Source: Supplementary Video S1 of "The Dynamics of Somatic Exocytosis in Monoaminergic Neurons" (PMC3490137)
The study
The authors image serotonin-containing vesicles in neurons from the raphe nuclei of newborn rats, in primary culture and in brain slices. They ask how vesicles in the cell body are stored, moved and brought to the membrane for release, before and after depolarization with high potassium.

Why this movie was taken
It is the recording made before depolarization, with no high-potassium solution added; a second movie, not shown here, films the same plane after it. It shows the cell body and processes of one serotonergic neuron in a raphe brain slice from a Wistar rat. No dye or genetic label is used: the signal is serotonin's own fluorescence, excited by three-photon absorption at 740 nm. False colour codes intensity. Bright spots may be single large vesicles or unresolved clusters of vesicles. Single panel, one optical slice, so spots can also enter or leave the plane in depth. 20 frames, 3 s apart, about 1 min in all. Scale bar 5 µm.

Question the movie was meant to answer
How, if at all, do the serotonin fluorescent spots move or change in brightness over this time in the unstimulated neuron?

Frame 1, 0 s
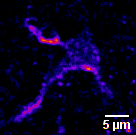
This raphe neuron is storing serotonin unevenly, with its densest pools in a process and at one edge of the cell body rather than throughout the soma. Such neurons make serotonin from tryptophan, and the transporter VMAT2 pumps it into vesicles, concentrating it to hundreds of millimolar [PMC7373235], enough for its own fluorescence to stand out; free cytosolic serotonin should contribute much less. Besides releasing it from terminals, monoaminergic neurons can release it from the soma, where depolarization and calcium entry drive vesicle fusion; in leech Retzius neurons, vesicle clusters must first travel to the membrane [PMC3463611]. This recording asks how much the stores move or change without that stimulus.

At this first time point, the soma holds a faint, mottled signal, probably unresolved vesicles around a nucleus that is not clearly outlined, though single specks this dim may be photon noise. A bright patch about 2.5 µm long lies along its lower margin. That position would suit a reserve near the membrane, but one optical slice cannot show docking. Processes leave the soma in three directions: one carries a very bright stretch about 4 µm long, another a moderate, elongated store, and the third only weak signal. These stretches are too long to be single vesicles, so they are probably crowded clusters. Two isolated spots beneath the soma may belong to neurites crossing the plane.

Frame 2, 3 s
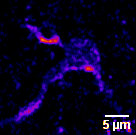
The neuron keeps its main serotonin stores in place over these 3 s, as expected if crowded vesicles are held or confined rather than streaming along the processes. The bright stretch in the process and the patch at the soma's lower margin stay put, though the patch looks more compact, about 1.9 µm instead of 2.4, because its flank facing the middle of the soma has dimmed.

Smaller pools are less steady. A spot farther out along the brightest process has lost about a third of its peak, and the two isolated spots beneath the soma have faded to about half but are still at their places, so they may yet be fixed neurite crossings. Vesicles could leave a thin optical section within 3 s by motor transport or jostling, but signals this weak also flicker by tens of percent from photon noise, and a slight focus shift could do the same. Spontaneous fusion is possible, but one step cannot show it. The soma's faint mottling has also rearranged, with no traceable path toward the membrane; at this brightness most of that change is probably noise.

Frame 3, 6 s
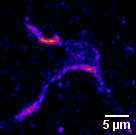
The neuron is still holding its large serotonin stores in place, and the smaller changes look more like fluctuation around fixed sites than directed traffic. The patch at the soma's lower margin, compact at 3 s, now stretches along the margin to about 2.6 µm, close to its starting length. Its vesicles therefore probably neither consolidated nor dispersed lastingly; local jostling or a slight tilt of the cluster through the plane could explain both steps, and so could photon noise at the patch's edges. The smaller pool beside it on the margin stays put.

Serotonin signal also strengthens in the long lower process, both within its store and along the link to the soma, and in the outer part of the brightest process. Gains in such separate places within 3 s fit a small focus shift better than vesicle delivery, and no spot can be followed between them. A spot beneath the soma is clearer again at its earlier position, which supports a fixed structure there. The soma's mottling shows no net movement toward the membrane.

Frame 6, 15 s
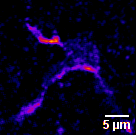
The neuron keeps its serotonin stores at the same sites over these 9 s, while the amount of signal at each site fluctuates. The patch at the soma's lower margin contracts slightly by 12 s, to about 2.2 µm, and is about 2.6 µm at 15 s. Changes this small need no vesicle movement, since photon noise at the patch's edges could make them, and there is no lasting loss.

A spot where the long lower process leaves the soma looks new, but a faint pool has been there since 0 s; it strengthens, blurs, then brightens in place, so nothing visibly travelled in. The store farther out loses its peak by 12 s and only partly recovers, and its link to the soma is weaker. In the brightest process, serotonin signal becomes stronger at the soma-facing end from 12 s while the stretch keeps its limits, possibly vesicles shifting within a confined cluster. Opposite changes in different pools argue against a uniform focus shift alone, though local tilt or noise remains possible.

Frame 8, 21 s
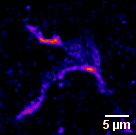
The neuron still keeps its large serotonin stores at fixed sites, with vesicle content or focus fluctuating inside them. In the brightest process, the strongest signal shifts from its middle and soma-facing end to both ends at 18 s, then evens out within the same limits. This weakens the hint of a lasting shift toward the soma and fits vesicles jostling in a confined cluster.

The third process carries a clearer strand of serotonin next to the soma at 18 and 21 s than at 15 s, joining the margin patch. Vesicles might be spreading from the patch, but by 21 s it is brighter than in any earlier frame and about 2.7 µm long rather than depleted, so this margin probably lies better in focus. In the long lower process, the store's main peak sits about 0.6 µm farther out than at 15 s. That returns it to the site it held from 3 to 12 s, so a fixed cluster regaining signal explains it better than outward vesicle movement. The spot at that process's root dims, then returns, which argues against permanent release there.

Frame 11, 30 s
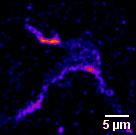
The neuron still holds its main serotonin stores in place, and the pool at the soma's lower margin has come down from its 21 s high. It weakens by 24 s, stretches along the margin with a small bulge into the soma at 27 s, then is slightly shorter at 30 s. Its total signal is only back at the level of 12 and 18 s, so the fall need not mean lost serotonin: vesicles may have shifted or left the optical plane. Spontaneous release is possible, but no discrete loss marks a fusion event. General photobleaching is unlikely, because the brightest process stays about as strong within the same limits.

In the long lower process, the store's outer peak stays put at 24 s, then weakens, leaving the strongest signal nearer the soma at 30 s. Two recurring sites trading brightness would explain this without travel. Its link to the soma fills in at 24 and 27 s, then breaks again, with no vesicle cluster visibly travelling through. A small pool near the third process's tip is clearer at 30 s, but it was already faintly present, so delivery need not be invoked.

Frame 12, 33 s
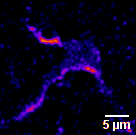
The neuron regains signal in its margin store without stimulation, so the lower level from 24 to 30 s was probably not lasting release. The patch at the soma's lower margin lengthens to about 2.8 µm and brightens again, with two peaks, as expected if vesicles jostle within a confined cluster or drift back into the optical plane.

Where the long lower process leaves the soma, serotonin brightens into a short streak, by more than half in 3 s. The small pool about 2 µm along the margin barely changes, so it cannot have supplied this gain; vesicles entering from above or below the plane, or flicker of a site that was also bright at 15 and 18 s, fit better. Farther out, the store's strongest signal lies about 1.3 µm more distal and its link to the soma fills in again, extending the back-and-forth pattern. The brightest process keeps its main stretch, with a stronger spot farther out, while the third process's tip pool weakens. These mixed changes show no net traffic toward the membrane.

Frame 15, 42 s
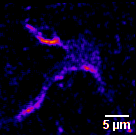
The neuron still keeps its large serotonin stores in place, and the only hint of movement is a sequence of brightenings where the long lower process leaves the soma. The streak that brightened there at 33 s is gone by 36 s, while a spot about 1.5 µm farther out strengthens; that spot peaks at 39 s and stretches outward at 42 s. Vesicles passing from one to the next would cover about 2 µm in 9 s, roughly 0.25 µm/s, slow enough for motor transport. But the outer spot already existed, the pool along the margin stays steady, and nothing is seen between the sites, so flicker of fixed clusters remains as likely.

The margin patch splits into two peaks, merges into a longer band, then weakens on the side facing the third process, without spreading into the soma. In the lower process, the store's peak moves about 0.7 µm farther out at 36 s, when it is dim, and brightens there by 39 s, a site it has used before. The brightest process keeps its main stretch, so general bleaching or depletion remains unlikely. No signal loss can be assigned to fusion.

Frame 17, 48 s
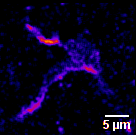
The neuron still holds its serotonin in the same places, but the spot at the root of the long lower process has gained signal. It had stretched outward at 42 s and is compact at its soma-facing end at 45 and 48 s, carrying more serotonin signal than in any frame up to 36 s. Gradual vesicle accumulation is possible, but no arrival is seen, and a slow focus shift could also bring a fixed cluster into view. The serotonin pool along the margin blurs into a faint continuous strand from this spot to the margin patch, but no cluster can be followed along it.

Within the patch, the peak shifts toward the third process by 45 s, then evens out, so the weakening I noted on that side was temporary. The third process brightens near the soma as the patch does, then fades, fitting shared focus change at least as well as vesicle export. The lower store dims, then extends toward the soma; crowded vesicles probably rearrange locally. The brightest process keeps its main stretch, but by 48 s the soma-facing end has dimmed by about a tenth while the middle stays bright, and the separate pool farther out recovers strongly. The two isolated spots beneath the soma persist, supporting fixed structures there.

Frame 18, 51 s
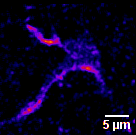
The neuron keeps its serotonin at the same sites, and the strand linking the margin patch to the long lower process now looks more like a row of separate clusters than a stream of vesicles. By 51 s it has broken up, leaving a distinct pool on the margin about 2.5–3 µm from the patch's peak, another near the process root, and the root spot itself, which widens outward by about 0.6 µm.

The patch brightens and its end facing this strand extends by roughly 0.6 µm, making it about 3.5 µm long, its longest so far. Vesicles from the strand may have joined it, but the third process strengthens near the soma and the lower store gains several peaks at the same time, so a better-focused margin and processes explain the set more simply. The brightest process does not follow: its peak narrows, its soma-facing end weakens further and the main stretch is dimmer overall, while the pool farther out stays strong. That contrast suggests local rearrangement or tilt rather than bleaching. A faint row of specks runs from the base of that process into the soma, but it reaches no membrane site that gains or loses signal, so it is no evidence of release.

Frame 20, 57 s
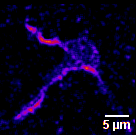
The unstimulated neuron ends the minute with its serotonin stores at their original sites, although the balance between some of them has slowly changed. The margin patch, still about 3.3 µm long with two peaks at 54 s, shortens to about 2.9 µm around one stronger peak at 57 s.

The brightest process has not regained its earlier signal. Its main stretch is about 15% below its level at 24–39 s, with the soma-facing end weakest at 57 s, while the pool farther out is now at its strongest. Vesicles may have redistributed outward inside this process, or the process may have tilted slightly in the plane; none can be followed across. A strand from its base to the soma is also clearer at 57 s than in any earlier frame.

The root spot and its neighbours along the margin form a beaded row near their earlier positions, supporting separate, tethered or confined clusters over streaming vesicles. The root spot has stayed bright since 39 s, while the third process's tip pool has faded to about half its early level, which a slow change of focal plane would explain most simply. The lower store strengthens at its outer end by 57 s, about 2.7 µm beyond its main peak, but faint serotonin was already there. Large-scale release at rest is unlikely, though single fusions and rapid movements could be missed at 3 s intervals.

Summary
This raphe neuron holds serotonin in a few dense stores, presumably vesicles loaded by VMAT2, while the rest of the soma carries only faint, mottled signal. In other work, depolarization and calcium entry drive somatic release; here the neuron is unstimulated, and its main stores stay at their sites from 0 to 57 s. The brightest process keeps its roughly 4 µm stretch, but from 48 s its soma-facing end dims and by 54–57 s the whole stretch is about 15% below its 24–39 s level. Meanwhile the pool farther out strengthens.

The patch at the soma's lower margin mostly varies between about 2 and 3 µm, little more than photon noise would give, peaks in brightness at 21 s and is longest, about 3.5 µm, at 51 s. The long lower process's store brightens slightly, with its main peak at recurring sites. The spot at that process's root flickers, then stays bright from 39 s, about half as strong again as in the first 20 s, while the third process's tip fades to about half. Vesicles are probably confined, with slow focus change or tilt and noise contributing.

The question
The movie answers partly. The large serotonin stores do not travel: the 0, 15, 30, 48 and 57 s frames show the bright stretch and margin patch at the same sites. Much of the frame-to-frame flicker, including the soma's mottling, is close to noise; averaged over many frames, the soma's pattern repeats, which suggests fixed structure. Slower brightness changes do occur: gains at the lower process's root and the brightest process's outer pool, losses in its main stretch and at the third process's tip. The signal summed over the whole neuron does not fall, so general bleaching or bulk release is unlikely. No spot can be followed to the membrane or along a process; the sequence near the lower process's root at 33–42 s has no visible intermediate. The movie cannot separate slow redistribution from focus change, or exclude single fusions and rapid transport between frames.

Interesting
First, serotonin pools along the lower margin and process root recur near the same places, roughly 1.5–2 µm apart at 57 s. They could be tethering sites on actin or endoplasmic reticulum, with the root site slowly gaining vesicles. I am moderately sure that the sites persist, but tethering and gain of vesicles are guesses. Fast z-stacks with labelled vesicles, before and after actin disruption, would test them.

Second, the soma's dense store lies at the margin between the long lower process and the third process. It could be a reserve near a release site or an export hub. In leech Retzius neurons, serotonin vesicle clusters rest a few micrometres from the membrane until stimulation moves them to it [PMC3463611]; whether this store is already at the membrane is unknown here. Membrane and synapsin labelling, with three-dimensional imaging during depolarization, could tell.

Third, in the brightest process the outer pool and the main stretch tend to change in opposite directions, and their summed signal varies by only about 3%. They may exchange vesicles within one process. My confidence is low, because tilt could explain it and the lower store brightens at the same time. Photoactivating a labelled vesicle protein in one pool would test for exchange.

